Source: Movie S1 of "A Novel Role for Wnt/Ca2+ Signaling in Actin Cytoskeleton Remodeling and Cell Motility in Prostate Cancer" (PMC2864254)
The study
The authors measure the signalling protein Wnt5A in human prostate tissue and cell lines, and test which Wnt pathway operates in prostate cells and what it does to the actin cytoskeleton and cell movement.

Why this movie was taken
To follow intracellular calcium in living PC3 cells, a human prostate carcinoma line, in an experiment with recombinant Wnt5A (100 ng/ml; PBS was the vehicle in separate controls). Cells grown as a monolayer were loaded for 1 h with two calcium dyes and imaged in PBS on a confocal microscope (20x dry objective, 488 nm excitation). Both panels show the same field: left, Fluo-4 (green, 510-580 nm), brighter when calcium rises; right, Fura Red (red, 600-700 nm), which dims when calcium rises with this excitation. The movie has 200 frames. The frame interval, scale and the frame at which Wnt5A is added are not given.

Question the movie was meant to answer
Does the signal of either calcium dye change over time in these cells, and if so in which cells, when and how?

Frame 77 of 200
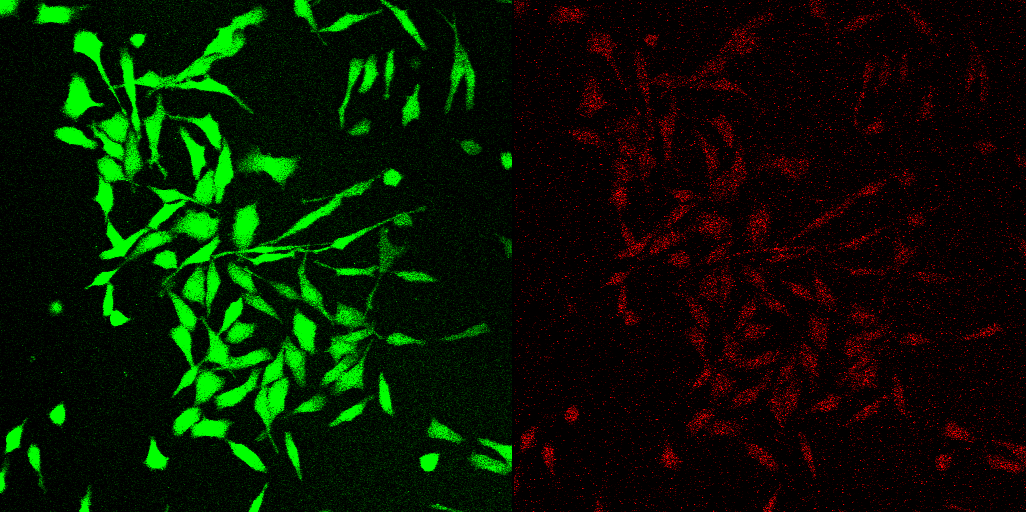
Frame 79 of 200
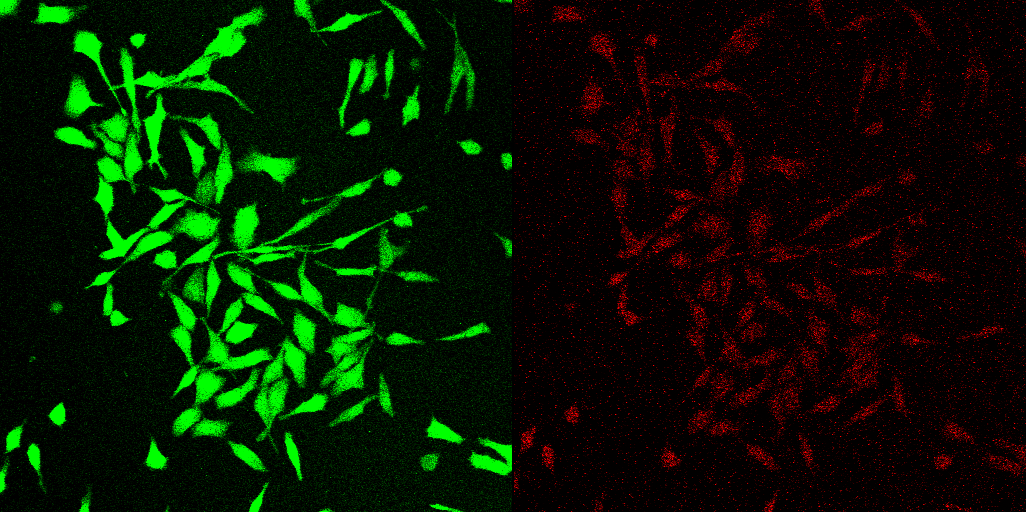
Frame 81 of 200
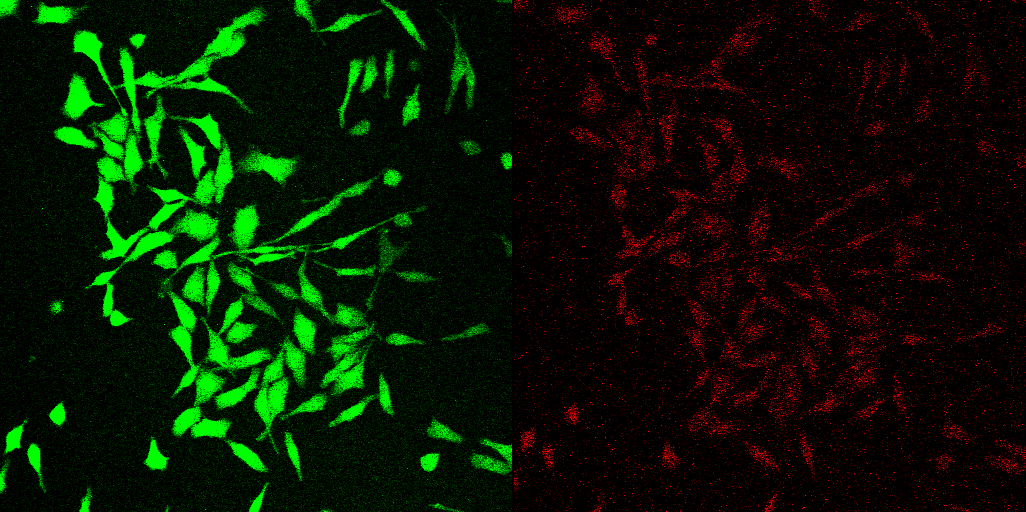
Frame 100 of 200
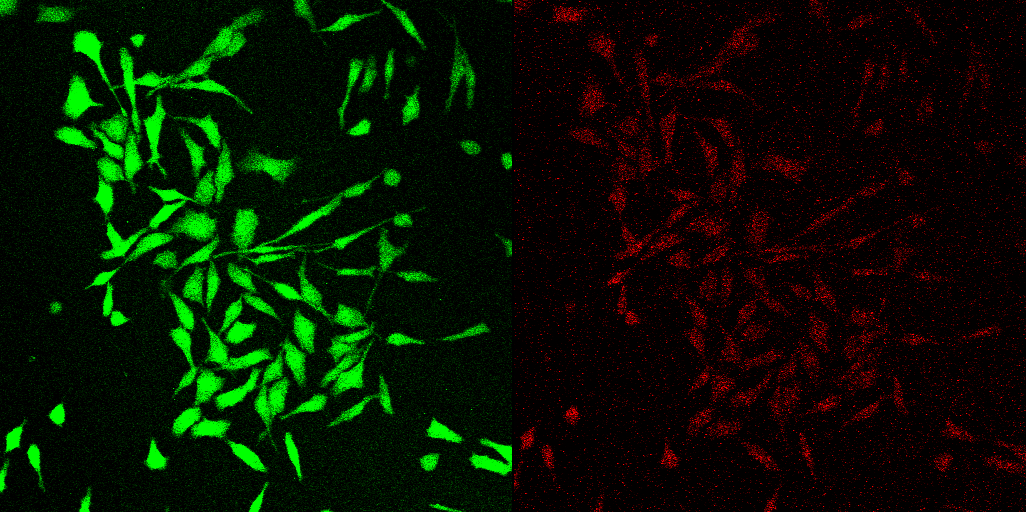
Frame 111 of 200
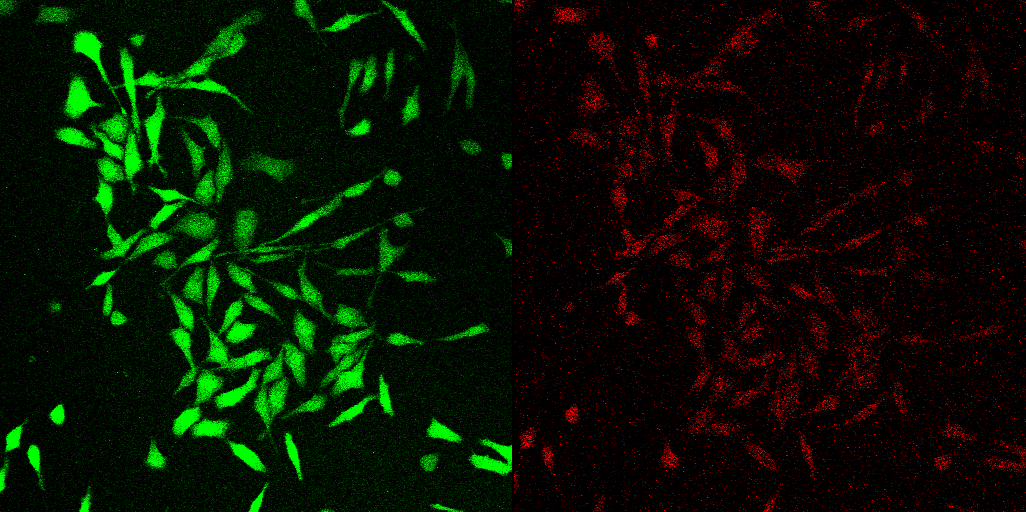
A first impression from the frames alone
A small cluster is recruited late, cycles in step, and later rises again together. Seen in the frames and tracked in the notes: three neighbouring spindles stay dim through 76 and reach high Fluo-4 together by 77, after cells farther out. Two spindles here, joined by a thin process, then peak together near 86, 90, 94, 98, 102-103, 107, 111, 115, 119, 123 and 128, while most other neighbours cycle out of step. At 169-173 two spindles near this edge rise to a plateau and the one between them follows by a frame or two. That the same cells take part in all three events is likely but not verified cell by cell. Inference: a coupled unit would explain all three, because cells that share IP3 or calcium act as a sink (late ignition), entrain each other (synchrony) and cross threshold together. A thin process carrying the coupling would be unusual in an otherwise unsynchronised population.

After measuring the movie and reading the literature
Two touching cancer cells pulse in step
In one field of about 100 prostate cancer cells, one of 58 touching pairs that could be tested pulsed in calcium together, beat for beat, for eleven cycles across the tip of a thin process, and a later unequal rise indicates that the two are separate compartments; what links them was not tested.

First the limits. This is one pair in one field. No blocker, dye exchange or membrane stain exists, and no second calcium movie, so the link between the cells and any dependence on Wnt5A are untested. Only 1 of 58 touching pairs that could be judged is locked.

Calcium rises through this PC3 field as a front, after which most cells oscillate at their own rhythm. The first reader picked out three late spindles at the lower right. They are there, but they are not one unit.

Two of them are remarkable. Cell B sends a thin process to the flank of cell A, and their Fluo-4 pulses match: r=0.949, first of 3486 pairs, next 0.878. Eleven of A's twelve peaks between frames 78 and 123 fall in the same frame in B, and the troughs differ by -0.02 +/- 0.07 frame. The cycle lengths wander, and wander together (r=0.91); independent oscillators would separate by 0.48 frame, against 0.07 seen. Five other cells of A's frequency reach at most 0.245 with it. Unsaturated pixels and Fura Red agree, cell-free gaps do not carry the rhythm, and before the response the pair is uncorrelated.

During the pulses the two could be one cell. The late rise suggests otherwise: A's edge goes up 2.4-fold, the process tip 1.3-fold and B 1.5-fold about a frame later. The A/B ratio shifts 1.57-fold, more than in any of 56 half-region controls (maximum 1.18). These controls lack so narrow a neck, and B's rise is not visible in Fura Red, so this is strong rather than final.

The third cell starts in the same frame and leads the late rise, but does not share the rhythm (-0.05, -0.02). Four unlinked cells start equally late. The coupled-sink idea is not needed, and A and B may have risen late independently.

The best reading is direct coupling at the process tip, most likely gap junctions, since PC-3 cells carry Cx43 and pass calcein. Against it, most touching neighbours are not locked. A leftover bridge between sister cells would explain the rarity; local ATP signalling is less likely.

The source paper plots single traces in Fig 3 and its calcium passages do not mention synchrony. Synchrony as a sign of gap-junction coupling is established in MIN6 cells and in models. What remains new is one clear PC3 example.

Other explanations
1. One cell with two bulges or a binucleate cell (10%). For: A-B correlation is as high as within one cell (0.86-0.98). Against: 1.57-fold ratio change, 0 of 56 half-region controls above 1.18; step in baseline (about 35-43 to 70-78) and in the late rise at the contact. Not fully excluded: the controls do not include a cell with so narrow a neck, and there is no membrane marker.
2. Sister cells joined by a leftover cytoplasmic bridge (15%, counted within direct coupling). For: similar size, thin link, rarity (1 of 58). Against: the process tapers from B and meets A's flank. Not excluded.
3. Contact-local paracrine signalling such as ATP (10%). For: PC3 calcium waves and ATP responses; in A549 cells the wave was gap-junction independent (PMC2857883). Against: C and the similarly fast cell (331,374), about 40 px from B, do not lock. Cell (350,378) is saturated and uninformative.
4. Uncoupled near-identical cells started together (5%). Against: shared cycle irregularity, interval r=0.91; five same-frequency cells at most 0.245 with A.
5. Chance (3%). Best of 3486 pairs, but well clear of the next and it is a touching pair.
6. Bleed, saturation, laser flicker (under 2%): gaps, unsaturated pixels, pre-response correlation and Fura Red antiphase all speak against.

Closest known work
Nearest: PMC3405138 (passages read): in MIN6 cells the synchrony of calcium oscillations reports Cx36 coupling. Same readout and logic; different cell, stimulus and connexin, and a population index.
PMC4484482 (passages read): PC-3 cells have high Cx43 and transfer calcein over 1-4 h. Same line and candidate channel; no calcium synchrony in the passages read.
PMC2857883 (passages read): PC3 and A549 calcium waves; gap-junction independence tested in A549; about 20% of cells oscillate after ATP. No locked pair in the passages read; favours the paracrine rival.
PMC5226819 (passages read): model of gap junctions synchronising agonist-driven oscillators; cites connected-hepatocyte work (Clair 2001, not opened).
PMC7226329 (review, passages read): Cx43 tumour microtubes and calcium waves in glioma; nanotubes reported in PC-3.
PMC4710989 (passages) and PMC3469499 (abstract only): connexin-bearing tubes, electrical and calcium coupling.
Left as new: one PC3 pair locked beat for beat at a process tip in a field where 57 other testable touching pairs are not. No such case was found in 10 searches, which match titles and abstracts only.

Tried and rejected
Three-cell unit: rejected, C uncorrelated. Coupled sink: not supported. Locking as a general property of contacts: rejected, 1 of 58. Runner-up pairs: (435,430)-(505,447), r=0.878, do not touch, 72 px apart; (490,460)-(505,447), r=0.83, touch at the frame edge; (331,374)-(345,362), phase locking 0.885 but r=0.72, in an overlapping fan; none pursued further. Bleed: first 'between' mask gave r=0.91 but overlapped B (mean 34); redone without cells r -0.15 to 0.24. Late A/B ratio relative to frames 1-60: 1.32, inside controls (95th percentile 1.36); the local before/after change is outside them. Fura Red in B at the late rise: no clear change (0.96). Nearby pairs in general are more alike (median r 0.47 within 40 px, 0.27 far), which a shared wave or ROIs in one cell can explain. Saturation: 76-84% of pixels clip at peaks, so peak heights are not used; r persists in unsaturated pixels.

